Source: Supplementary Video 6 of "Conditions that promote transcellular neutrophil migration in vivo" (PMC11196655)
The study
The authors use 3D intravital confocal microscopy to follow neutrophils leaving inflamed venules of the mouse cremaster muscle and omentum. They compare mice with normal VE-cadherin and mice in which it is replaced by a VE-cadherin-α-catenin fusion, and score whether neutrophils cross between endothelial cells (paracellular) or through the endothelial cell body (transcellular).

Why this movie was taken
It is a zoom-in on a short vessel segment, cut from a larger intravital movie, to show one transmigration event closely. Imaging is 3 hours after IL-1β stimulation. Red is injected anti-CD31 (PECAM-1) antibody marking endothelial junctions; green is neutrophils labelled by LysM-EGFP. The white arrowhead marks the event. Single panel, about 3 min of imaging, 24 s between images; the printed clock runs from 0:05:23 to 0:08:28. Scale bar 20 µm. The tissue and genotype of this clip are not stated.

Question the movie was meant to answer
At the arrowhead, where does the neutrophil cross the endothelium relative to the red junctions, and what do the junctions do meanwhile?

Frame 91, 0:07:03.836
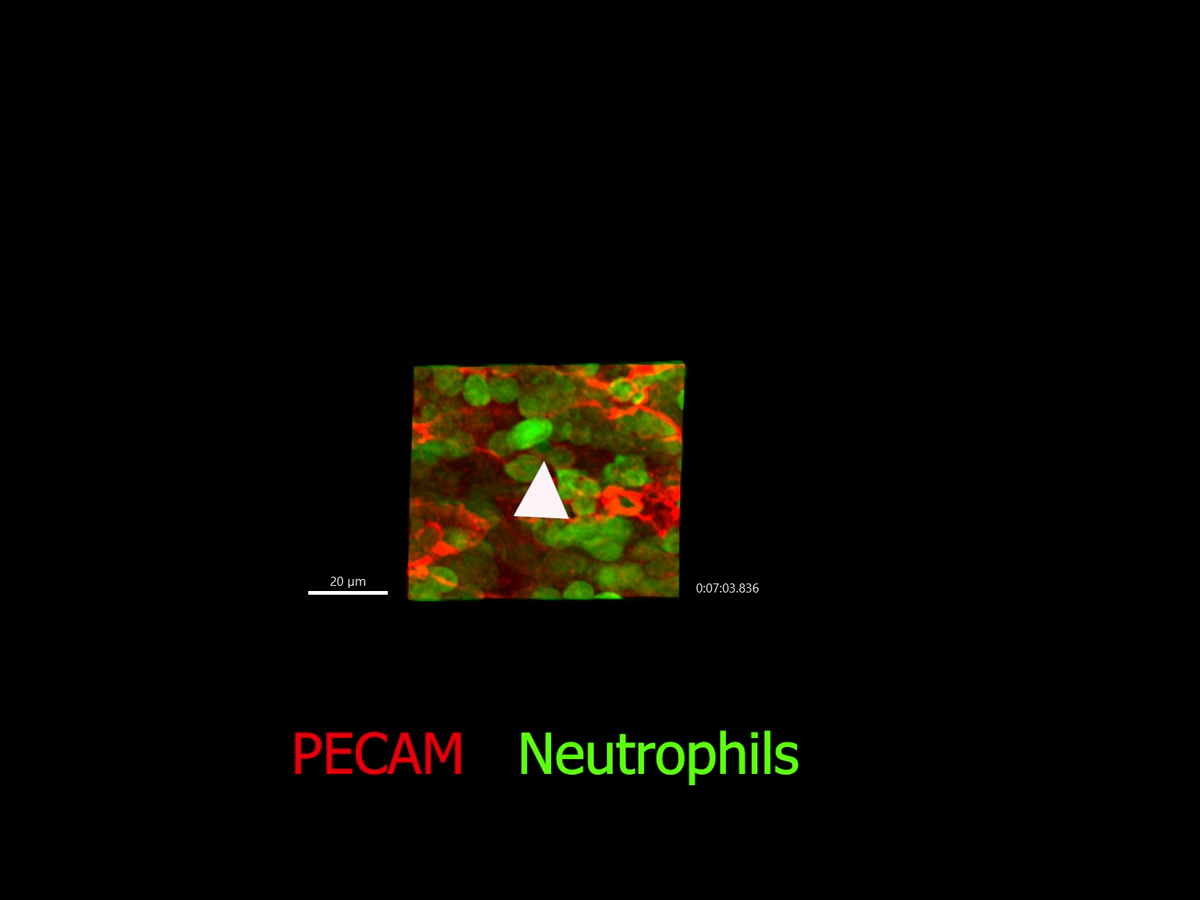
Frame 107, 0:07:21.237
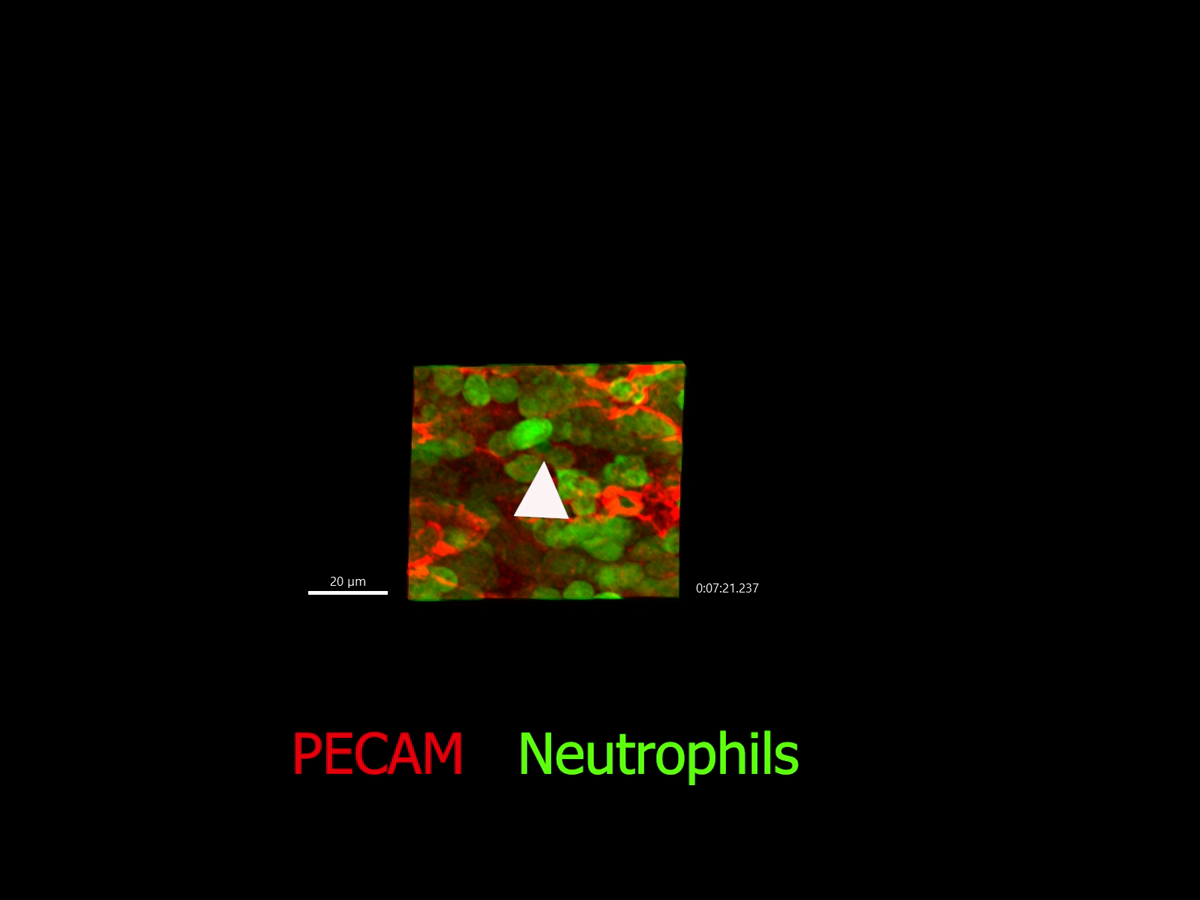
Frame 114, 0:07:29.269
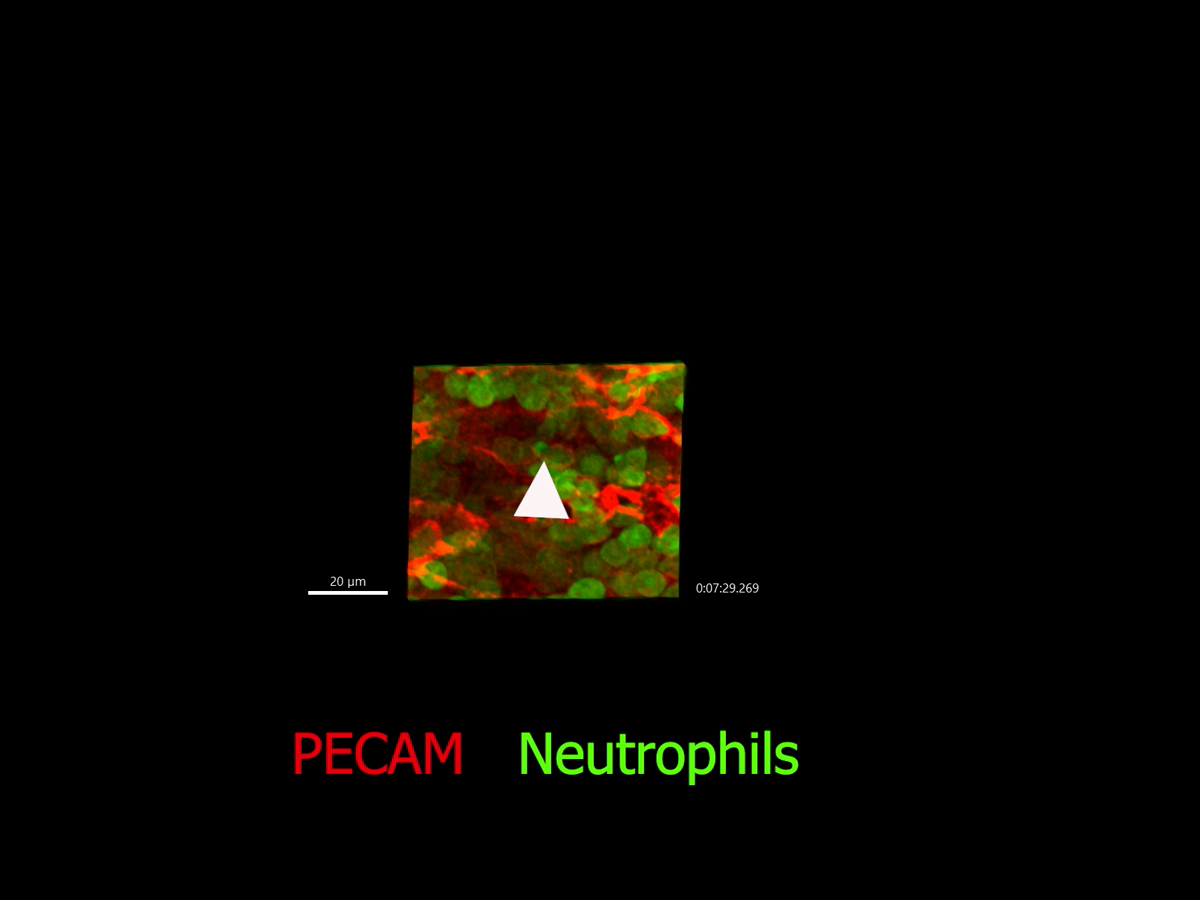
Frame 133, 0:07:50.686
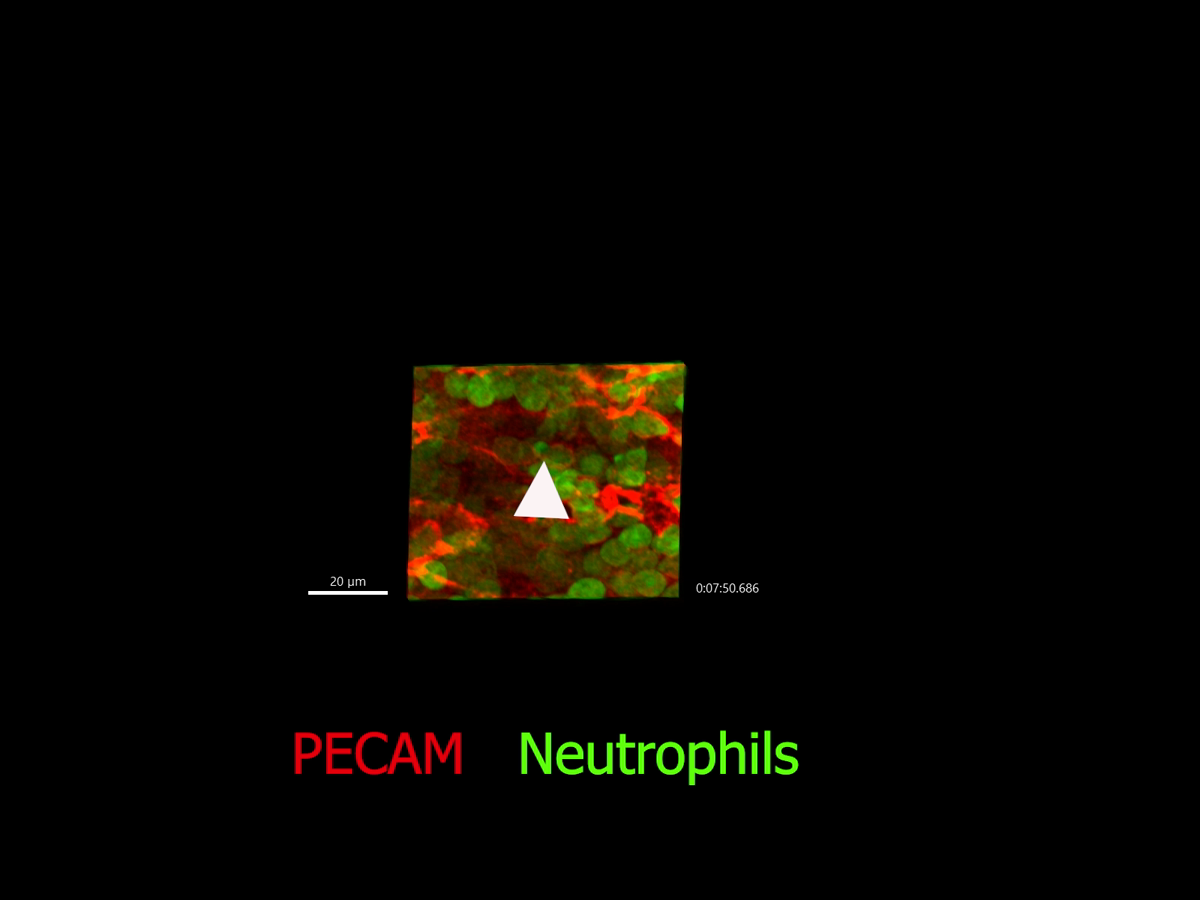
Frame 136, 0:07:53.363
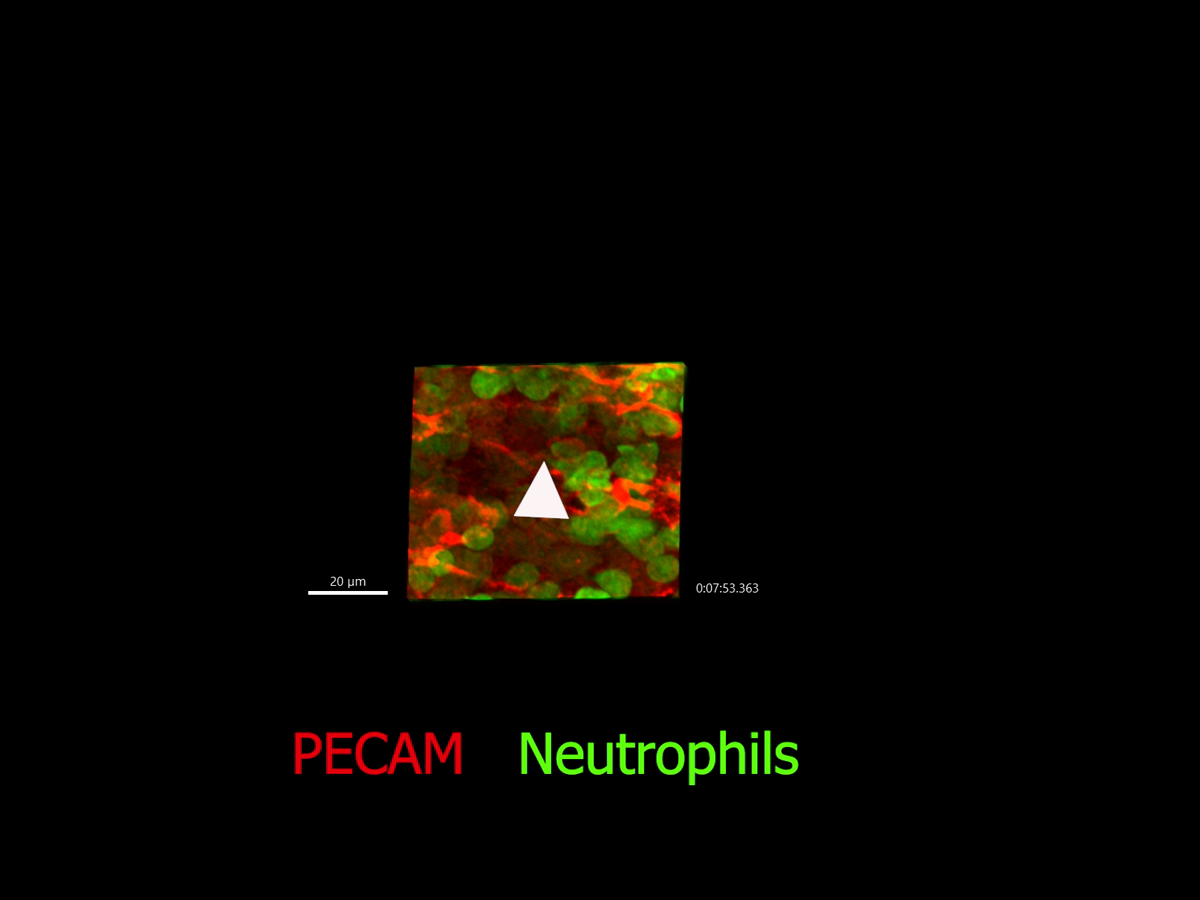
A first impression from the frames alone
A PECAM-1-rimmed oval becomes plainer as the pore closes, then becomes an irregular PECAM-1 patch. A dim oval with a faint PECAM-1 rim is seen beside the pore at 0:07:03, is plainer at 0:07:29, is fully rimmed at 0:07:53, and is replaced at 0:08:18 by a short irregular PECAM-1 patch with no recognisable dim cell inside. The timing links it to the crossing. It could be the emerged neutrophil with its own PECAM-1, endothelium domed over a subendothelial cell, or PECAM-1-rich endothelial membrane accumulating at the resealed site. The patch outlasting the visible cell favours an endothelial contribution, but this is inference.

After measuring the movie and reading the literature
A neutrophil's ring gives way to a patch
After a white blood cell bores through a vessel-lining cell, a ring of the lining's surface marker appears around it next to the closing hole, and one image after the hole is first seen closed the ring is replaced by a small crumpled patch of that marker.

A neutrophil leaving a venule must pass the endothelium and then the outer wall, and can pause in between. Is the PECAM-1-rimmed oval beside a transcellular pore that paused cell, endothelium over it, or something unrelated?

The tests that would settle the source, side views of raw stacks and PECAM-1-deficient neutrophils in normal hosts, cannot be run here. What follows on source and mechanism is inference.

The observation is real. The clip has eight distinct images. In video 7, the red-only rendering, the pore opens, peaks at 6.3 um2 and closes; an oval touching its edge becomes a ring of about 9 x 6 um over the old pore site, and one image later a filled patch on the same footprint. A free ring search finds it in 3 of 3 reported images (0.31-0.41) and in none of the other five; the top of 28 control sites is 0.08. The patch is 1 image of 1 event.

The best reading, about 75%, is endothelium tented over the emerged neutrophil. The neutrophil filling the pore is bright green but low in red. Of 15 other sampled neutrophils, none had edge red more than 7% above its surroundings, although a few had raised red centres, so some neutrophil label cannot be excluded. Green inside the oval falls as the patch appears, yet stays above the upper surround. About three quarters of the summed red excess remains. Collapse of slack membrane fits; delivered endothelial PECAM-1, or a CD31-rich uropod or remnant, also remain possible for the patch.

The ring is not confined to the transcellular route: in one paracellular event in WT omentum it is found again, rim minus interior 0.42 against a control maximum of 0.10 (35 controls), after the pore closes. Its pore was less dark than the transcellular one. Green is still beneath that ring when the recording ends, so the patch is untested there.

The authors display the ring. Fig. 2 shows this oval at 0:07:53 with an arrow, and the paracellular counterpart; the passages and legends read do not describe it. Fig. 3 and Supplementary Fig. S1 give event counts and blood velocity. The nearest known work is endothelial domes on both routes in vivo (PMC2250804), described before exit. So the ring is a new case of a known kind, two events in all. What is left as new is the patch, from a single image, with its cause untested.

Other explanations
Neutrophil's own PECAM-1 (15% for the ring, 20% for the patch). For: CD31 gathers at the uropod (PMC10431918), and a uropod or remnant could stay at the exit; a few sampled neutrophils had raised red centres. Against: little red in the pore-filling cell, no strong edge on 15 cells, ring around the whole cell.

Active delivery of endothelial PECAM-1 to the resealing site (under 10% for the ring, 20% for the patch). For: about three quarters of the red excess remains as green falls. Against: summed excess falls from ring to patch; the ring surrounds the cell, not the pore. One image cannot exclude it.

Luminal cell at another depth (under 5%). Against: contact with pore, timing, ring in a second event.

Pre-existing junction segment (under 3%). Against: absent at frames 12-35.

Codec, cross-fade or overlay artefact (under 3%). Against: separate arrow-free rendering, video 7.

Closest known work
Nearest: PMC2250804 (passages opened). Endothelial domes enclose neutrophils on both routes in mouse cremaster. Same: endothelium over the neutrophil in vivo, both routes. Differs: there the dome is described before exit with endothelium still intact beneath; here the ring follows the pore. What is left as new is the patch after the ring, 1 image of 1 event.

PMC4737874 (passages opened): PECAM-1 around the basolateral F-actin ring and in apical protrusions, both routes, in vitro; pores close behind the cell. Differs: no ring beside a pore followed by a patch in the passages read.

PMC6303217 (passages opened) and PMC9672103 (passages opened): neutrophils enter and crawl in the sub-endothelial space of inflamed venules. No ring or residual patch in the passages read.

PMC10431918 (passages opened): CD31 at the neutrophil uropod; basis of the main rival.

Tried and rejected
Ellipse score for the paracellular ring in overview videos 2/3 came out against the ring (rim falling 1.87 to 0.92 of background) but arrowheads and junctions lay inside the masks, so it is uninformative; repeated on arrow-free video 5 it found the ring. In that event the score exceeds controls clearly only in the last 3 images (0.24, 0.37, 0.42); earlier crescents score within or near controls (max 0.10). Bleed-through rejected. Pre-existing junction segment rejected. Late patch in the paracellular event: not testable. Literature searches for membrane remnants and targeted recycling gave no match.

